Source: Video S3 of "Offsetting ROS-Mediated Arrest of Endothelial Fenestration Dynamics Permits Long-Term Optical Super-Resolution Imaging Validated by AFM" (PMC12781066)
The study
The authors image living primary mouse liver sinusoidal endothelial cells, whose thin membrane has fenestrations (transcellular pores, about 50–350 nm), and test how membrane dye, illumination and medium supplements affect them.

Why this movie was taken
Label-free atomic force microscopy (AFM) separates effects of dye from effects of light. Cells from wild-type male C57BL/6 mice, at 37 °C, probably with 1% Oxyrase, an oxygen scavenger. The general protocol is imaging medium, BioTracker 555 membrane dye, dye washout, then fluorescence-lamp illumination (30 s); the step is not printed on the two frames seen. Left: topography (height); the colour bar is 0–3 µm with a 10 µm scale bar in the first, large scan, and 0–400 nm with a 1 µm bar in the last, small scan. Right: stiffness contrast of the same area; bright is stiff substrate, dark is soft cell. T runs from 5 to 166, presumably minutes (no unit printed).

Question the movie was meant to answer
How do the fenestrations and the surrounding cell sheet behave over the experiment with this supplement, and does anything change between its steps?

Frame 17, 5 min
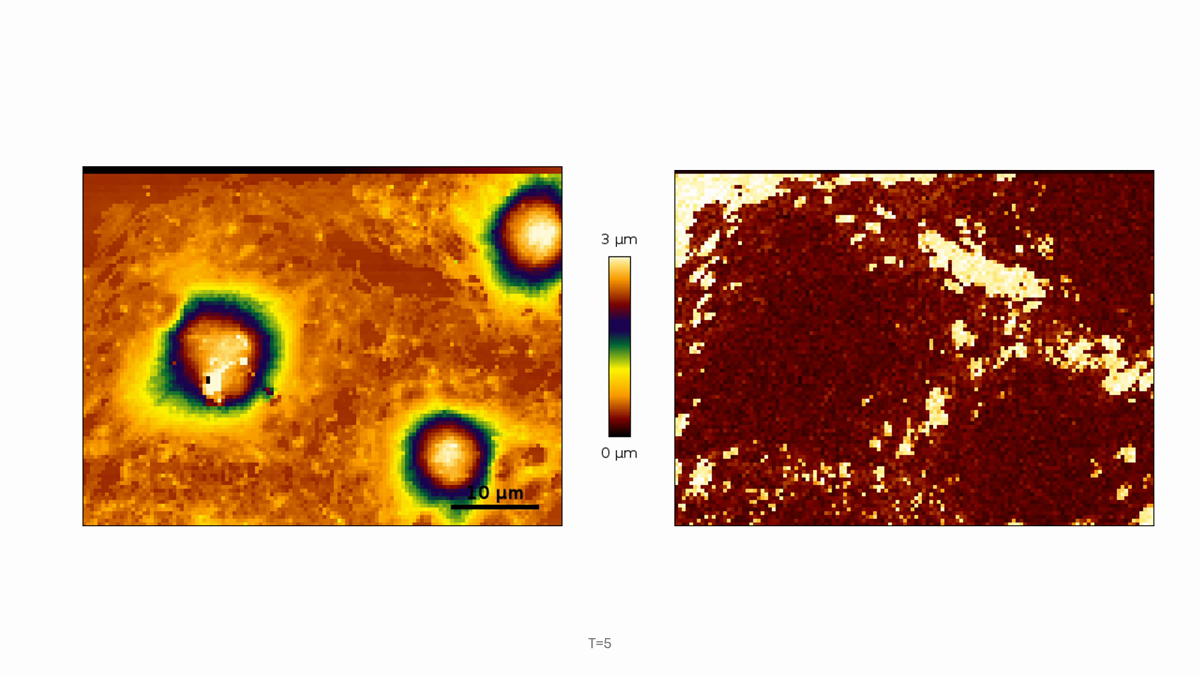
These are liver sinusoidal endothelial cells, which in the liver line the sinusoids as a flattened filter. Their fenestrations, open pores without a diaphragm and often grouped in sieve plates, let plasma solutes and small lipoproteins reach hepatocytes while holding back blood cells. An actin and spectrin skeleton supports the pores; in isolated cells they migrate, change diameter and last only about 20 minutes [PMC8473804]. The experiment asks whether dye or light disturbs this membrane. The opening titles name Oxyrase, which lowers oxygen and so should limit light-driven oxidative damage, and then the control step, so this is the state before dye or lamp.

At this early time at least three cells are spread on the substrate. Each bulges around its nucleus into a dome about 10 µm wide and up to roughly 3 µm high, then flattens into a periphery only a few hundred nanometres thick. The cells cover most of the field as soft material but do not form a sealed sheet: stiff substrate shows through a gap over 10 µm long, low in topography too, and through patches along probable cell borders. The smaller stiff specks may be fenestrated areas, small gaps, or membrane so thin that the tip feels the substrate. With about half a micrometre between measuring points, this scan cannot resolve single fenestrations.

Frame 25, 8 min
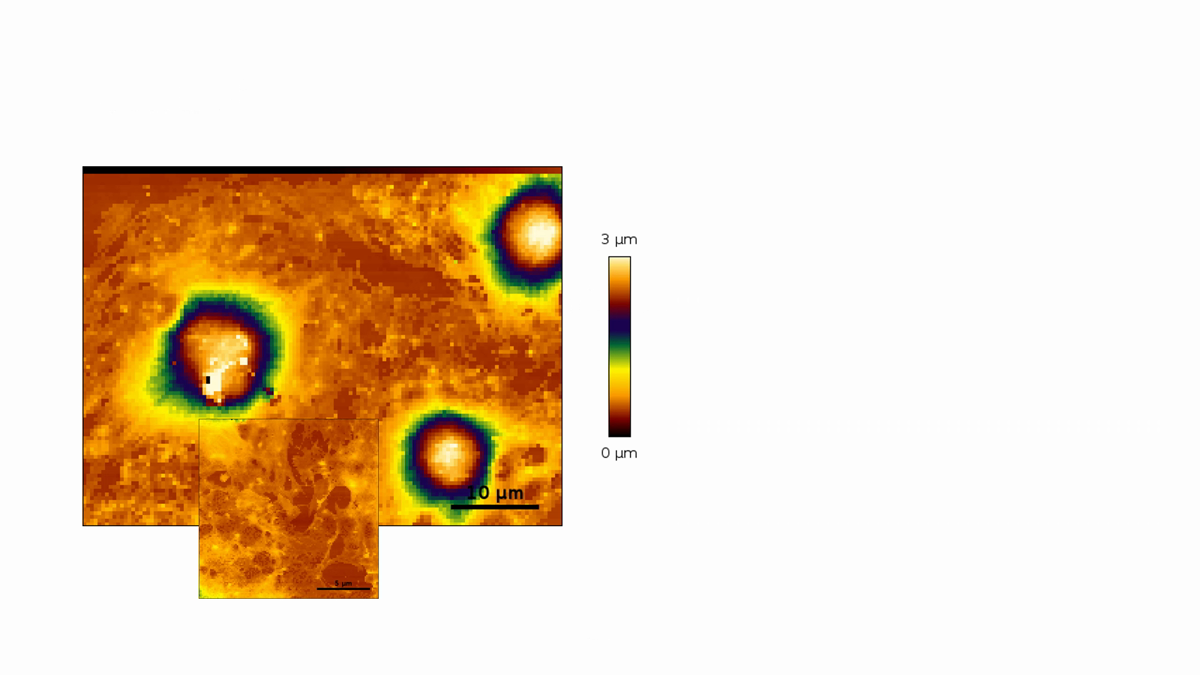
The cells show no measurable change over this interval: the three domed cell bodies come from the same overview scan, so their sameness says nothing about stability. What is new is a finer scan, about 17–20 µm wide, placed over the thin periphery between two of the cells, where fenestrations would be expected.

There the periphery proves to be uneven. Slightly raised, finely textured cytoplasm surrounds rounded and elongated low areas, many 1–3 µm across. Several lie near the stiff patches of the earlier map, so some are probably true gaps where cells or lamellae fail to meet. Others could be sieve plates, depressed because the membrane there is thinnest. They are far too large to be single fenestrations of 50–350 nm, which may contribute to the fine texture but cannot be identified at this scale. No stiffness map is shown here, so gap and thin membrane cannot yet be separated.

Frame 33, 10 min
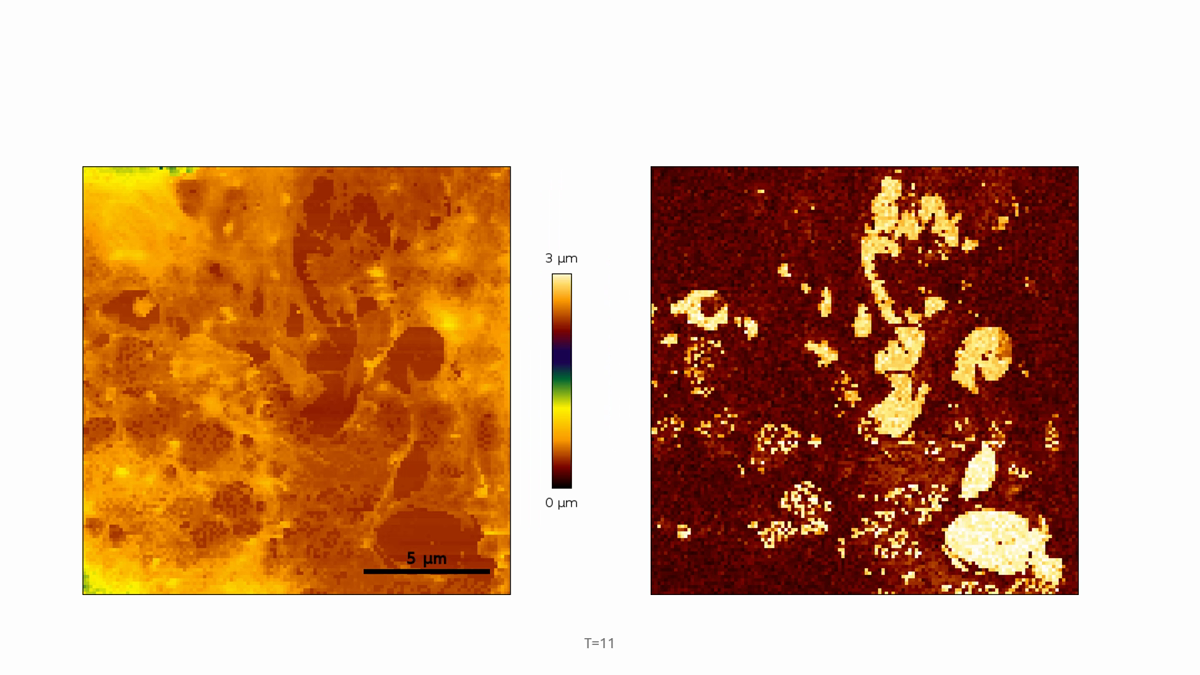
At T=11 the cell sheet shows no clear movement; this seems to be the same fine scan, now paired with its stiffness map, which separates the two kinds of low area left open earlier. Some are true gaps: the large oval, the spindle next to it and the irregular chain between the cells are low and continuously stiff, so the tip reaches bare substrate. Their lengths of roughly 2–5 µm far exceed any fenestration, and they probably lie where neighbouring lamellae fail to meet, though holes within one cell are possible.

Other low areas, 1–3 µm across, are probably sieve plates. They break into clusters of stiff specks separated by soft material, as expected if pores expose substrate between thin cytoplasmic bridges. Specks of one or a few measuring points, about 0.13 µm apart, fit the size of fenestrations but are too coarse to measure their diameters. The cells thus appear fenestrated in the control step, and gaps are already present before any dye or lamp.

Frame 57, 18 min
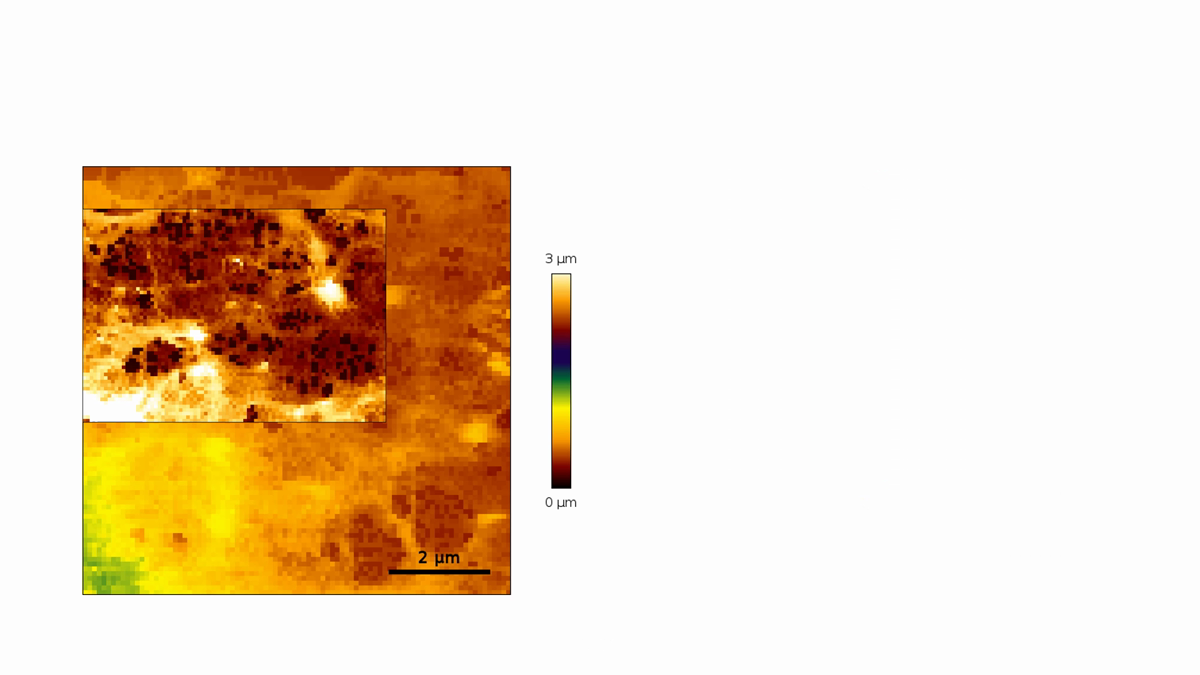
The cells are now resolved at the scale of their filter: single open fenestrations, grouped into sieve plates. At T=17 an 8.5 µm field over the left part of the earlier scan, extending slightly past its edge, shows clusters of small stiff specks coinciding with the shallow depressions. A finer topography scan of about 7 × 5 µm then shows many separate round pits, roughly 150–250 nm across, within plates 1–2 µm wide. This strongly supports the earlier reading of these depressions as sieve plates rather than torn sheet.

Thicker cytoplasm separates the plates and probably holds organelles and supporting cytoskeleton. The nearby mound, about 1 µm high, gives almost no stiff specks, which fits pores forming only where the two membranes lie close together.

The stronger relief in the finest scan probably reflects a narrower height scale, not thinning. Since each scan differs in resolution, opening or closing of pores cannot be judged yet; this is the reference state.

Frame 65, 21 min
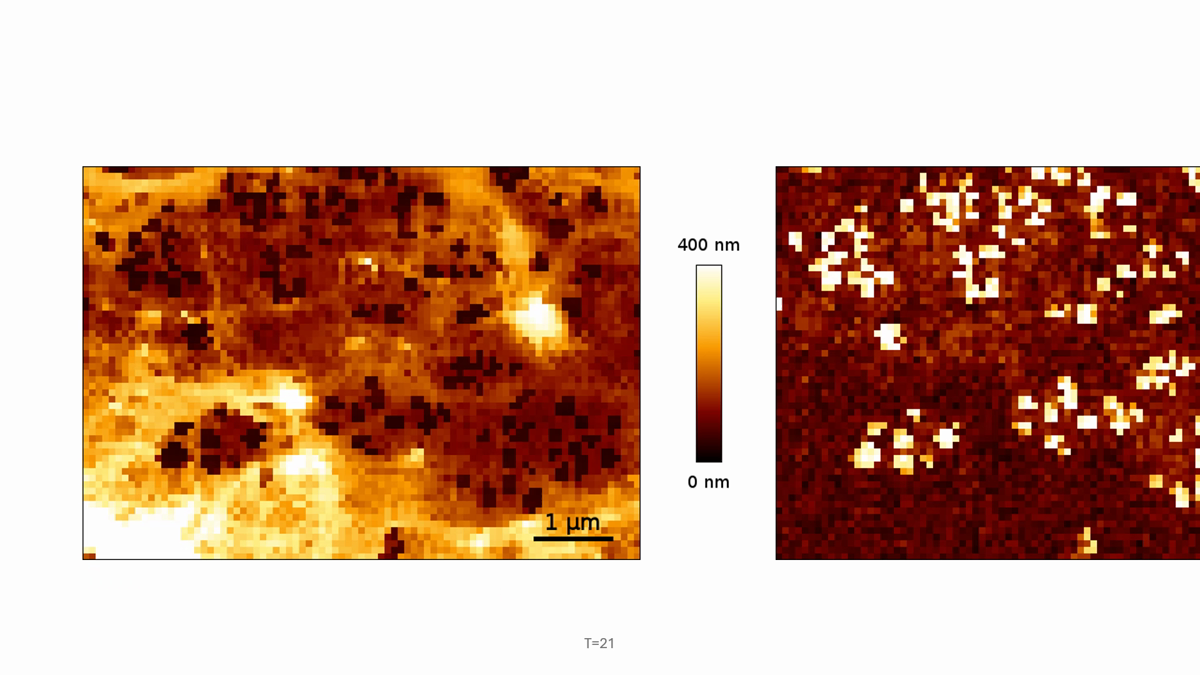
The pits in the sieve plates can now be identified as true transcellular fenestrations. At T=21 most of the small pits, about 150–200 nm wide, coincide with stiff specks wherever the plates are mapped, so the tip reaches substrate through them. Dimples in an intact membrane would instead read as soft. The membrane between pores stays soft and rises only roughly 100–150 nm, while the ridges around the plates reach 200–400 nm or more. That fits plates forming where upper and lower membranes nearly meet, with thicker cytoplasm framing them, probably supported by actin. The slightly higher stiffness of some thin areas probably comes from the substrate below.

This is the fine scan already shown as an inset, now with its stiffness map, so the identical plates, ridges and raised spot say nothing about stability. The cell is still in the control step, before dye or lamp, so this is a labelled starting point: open pores crowd plates 1–2 µm wide, and stiff floor makes up about a tenth of the mapped area. Whether any single pore opened or closed cannot be judged from one scan.

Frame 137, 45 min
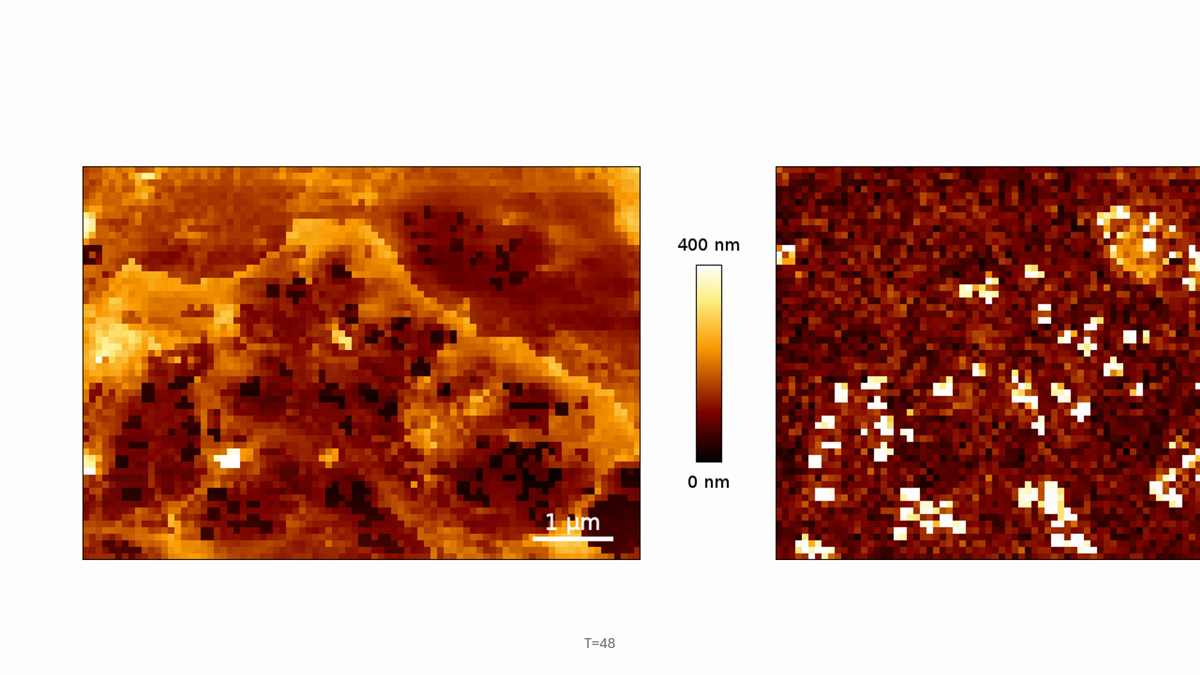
The sieve plates do not stay fixed even in the control step: the thin, fenestrated cytoplasm rearranges within minutes while the pores within it stay open. The dispersed plates at T=21–24 give way by T=29–36 to more compact ones, including an elongated plate 2–3 µm long, framed by cytoplasm reaching 400 nm or more. Stiff floor stays near 8–10% of the mapped area throughout, so this is redistribution more than gain or loss. It probably reflects actin-driven remodelling and flow of cytoplasm or organelles, as in other live AFM work on these cells. By T=36 a low, uniformly stiff gap about 1 µm wide stands beside the large plate where a thin, almost soft area lay at T=35. Drift of about a quarter of a micrometre is too small to bring all of it in, so it probably opened here, before any dye.

BioTracker 555 is then added. At T=40, with dye present, the scanned field no longer matches: two gaps about 1 µm wide expose substrate beside scattered pores and smooth cytoplasm. At T=48 the field has changed again, with ridges of roughly 200–250 nm around scattered pore clusters. The cells stay fenestrated in the dye, but without a shared field neither the gaps nor the looser plates can be credited to it.

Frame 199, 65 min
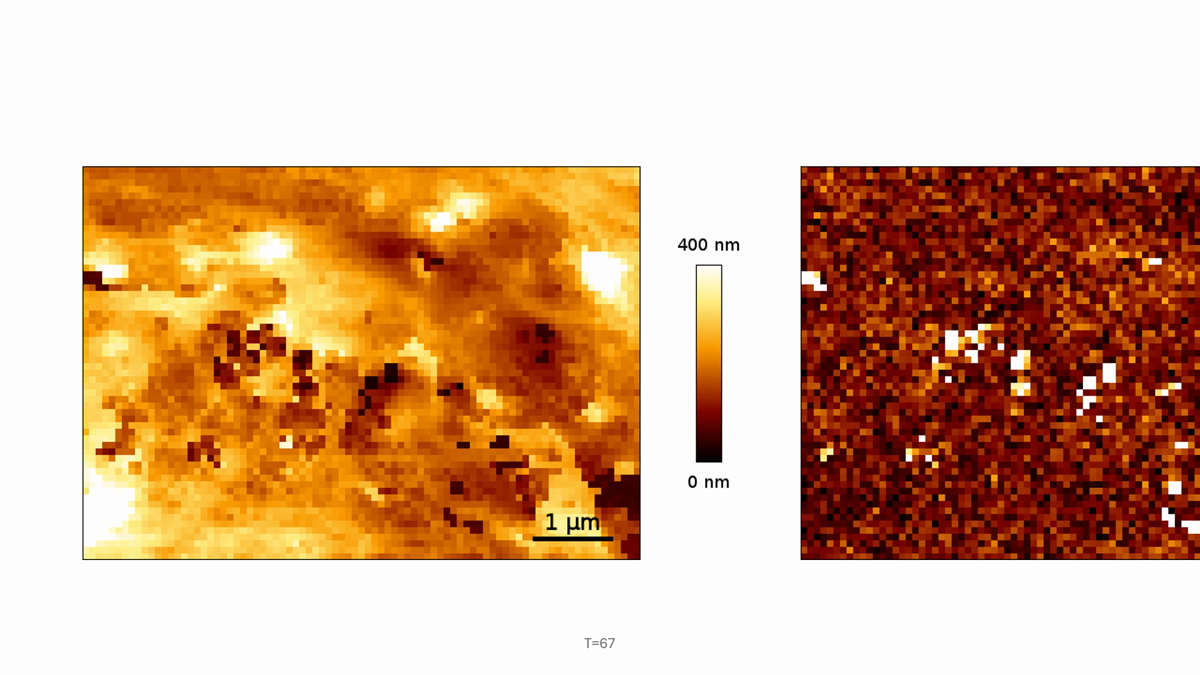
With BioTracker 555 in the medium, the cells lose open fenestrations as their thin periphery thickens, the first clear reversal of the fenestrated state. From T=48 to T=56 the same ridge, probably a cell margin or overlap, frames the plates, while pores rearrange and stiff specks begin to thin out. The change then accelerates: at T=59 the ridge is buckled and the cytoplasm higher. At T=61 one plate beside the ridge briefly reopens, but by T=67 nearly half of the field stands above 200 nm, against about a tenth at T=48, and only a few stiff clusters are left. Stiff floor falls from about 8% of the mapped area at T=51 to about 2% at T=67. The plate beyond the ridge has become a shallow, soft dimple with little sign of open pores.

The lowest pits stay near the same height, so a simple height offset is unlikely. Cytoplasm has probably moved into the plates as actin reorganised or contracted, separating the membranes and closing pores. Some plates remain open and no large tear appears.

The fluorescence lamp has not yet been used, so light exposure from it is not the cause. The dye is a candidate, but slow deterioration, repeated scanning or ordinary turnover, in which pores in culture last about 20 minutes [PMC8473804], could do the same.

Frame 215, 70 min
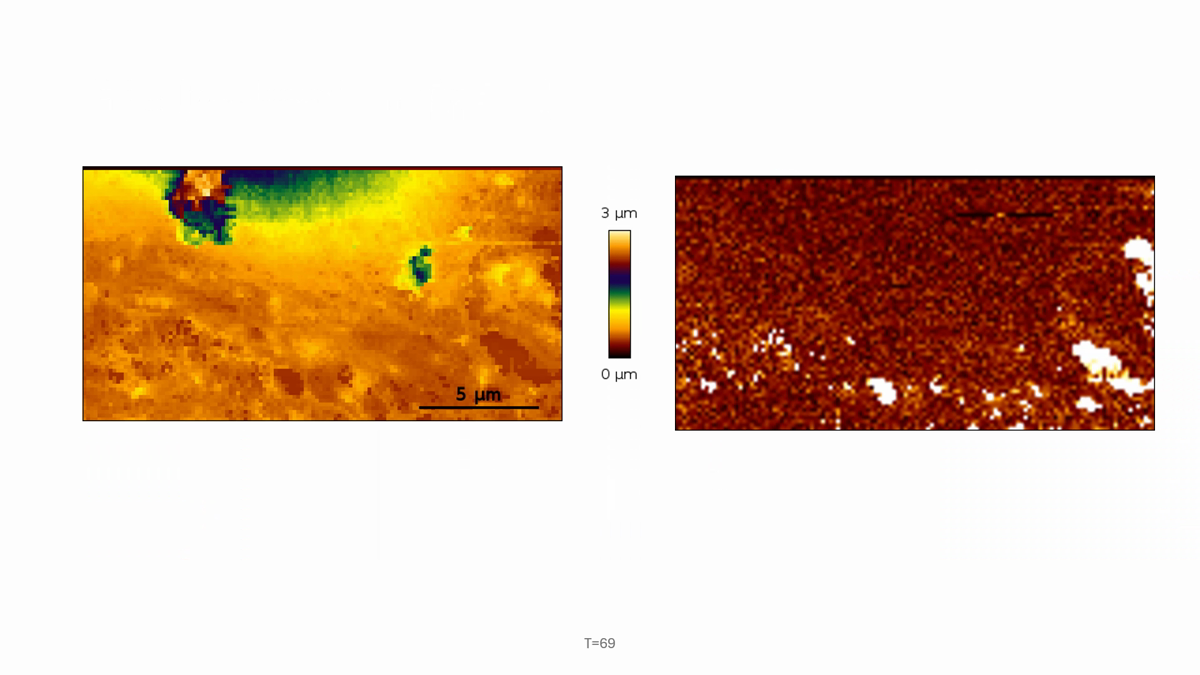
The dye has now been rinsed out, and the cells still carry open pores and remain spread, so the loss seen in the fine scans during dye exposure is partial and may be local, not a general shutdown. This wider T=69 scan, about 20 × 10 µm, shows clusters of stiff specks along the thin periphery, probably surviving sieve plates, though at about 0.16 µm between measuring points the pores cannot be counted or compared with T=67. Larger low, stiff patches, about 1–2 µm long, are gaps to bare substrate. Such gaps were present at T=11, in the control step, so they are not clearly new damage.

Toward the cell body, which rises to about 2 µm, the cytoplasm is uniformly soft and lacks pores, as expected where the two membranes lie far apart. Two abrupt protrusions stand on this thicker region, the larger near 2.5–3 µm high. They read as soft, so they could be blebs, a stress sign, or adhering cell debris. Without an earlier matching scan, their onset cannot be placed before or after the dye.

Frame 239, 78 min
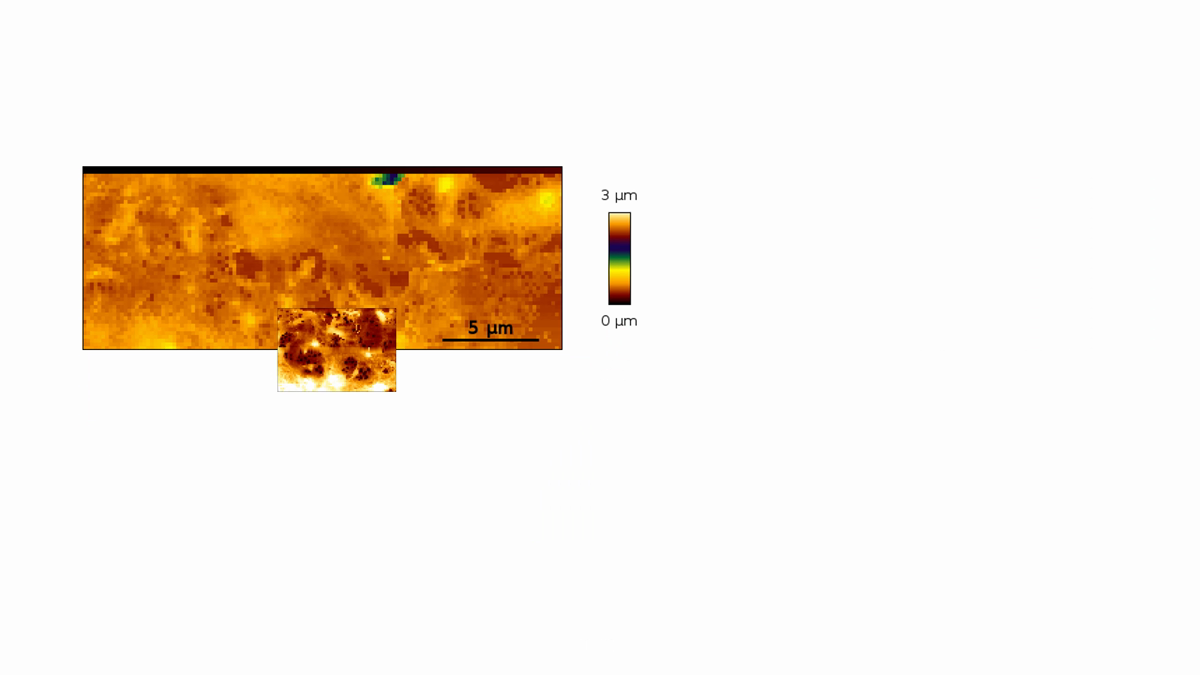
The cells keep a spread, perforated periphery at T=81, so the pore loss seen at T=67 has not become a general collapse or retraction. The new scan, about 25 × 9.5 µm, seems to overlap the last one but extends farther from the cell body. The protrusion at its edge may be the smaller one seen at T=69, but matching is approximate. Low, stiff patches 1–2 µm long, one of them crescent-shaped, are gaps to bare substrate, and clusters of stiff specks between them are probably surviving sieve plates. More gaps are visible than at T=69, but most of the extra ones lie in thin periphery not scanned before, so widening or fusion of pores is possible but not shown.

A finer topography scan, roughly 6 × 4 µm, then shows rounded depressions about 1 µm wide, some with smaller pits, between thicker cytoplasmic ridges. This is sieve-plate architecture, although without its stiffness map open pores and shallow dimples cannot be separated. Deeper, smooth-floored depressions could be small gaps.

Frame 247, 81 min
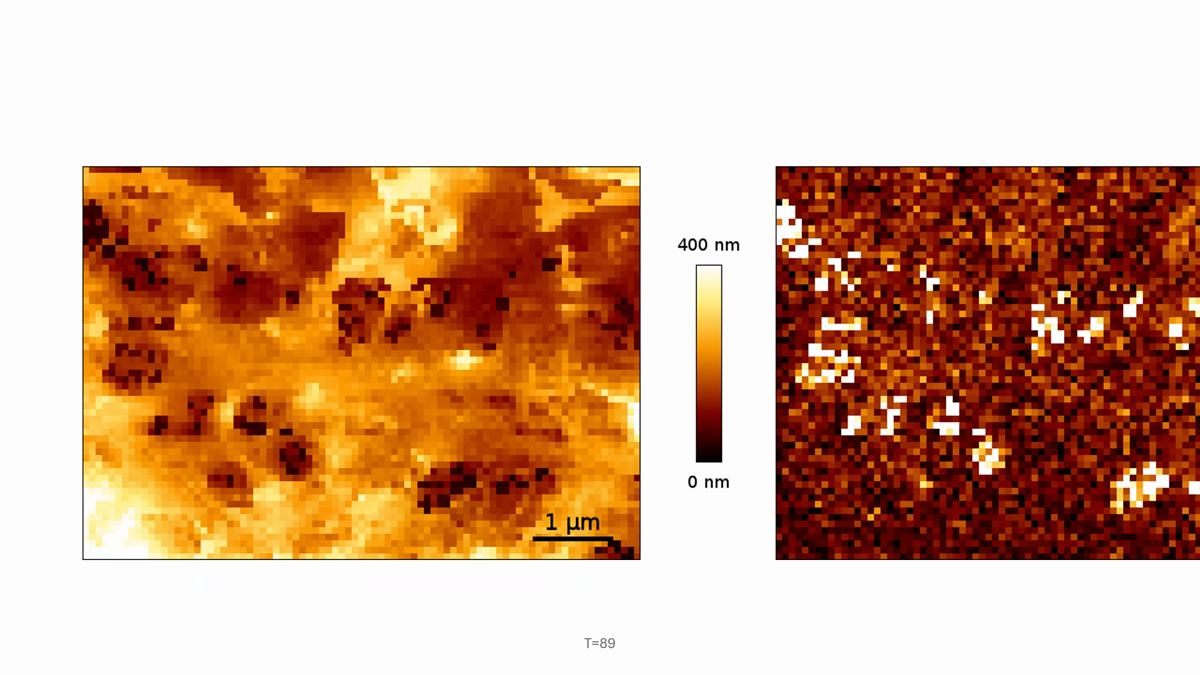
In the dye-free rinse step the cells keep open fenestrations at T=84–89 while the sieve plates around them are rearranged, so the loss at T=67 was not lasting for the whole periphery. At T=84 the pits in plates about 1–2 µm wide coincide with stiff specks, which makes them true pores. The smooth-floored depressions that the cropped stiffness map covers are soft, so they are thin, unperforated cytoplasm rather than gaps.

By T=89 the large plate has broken into smaller clusters, many under 1 µm wide, with a paired plate near one edge, while the thickest cytoplasm, above 400 nm, now stands mainly in one corner. The broad relief still lines up between the two scans without a measurable shift, so drift does not explain the new pattern. Cytoplasm has probably moved between the plates as actin remodelled, splitting some and forming others. Five minutes without an intermediate scan prevents tracing individual plates. Stiff floor stays at about 5% of the mapped area, so this looks like turnover rather than further closure.

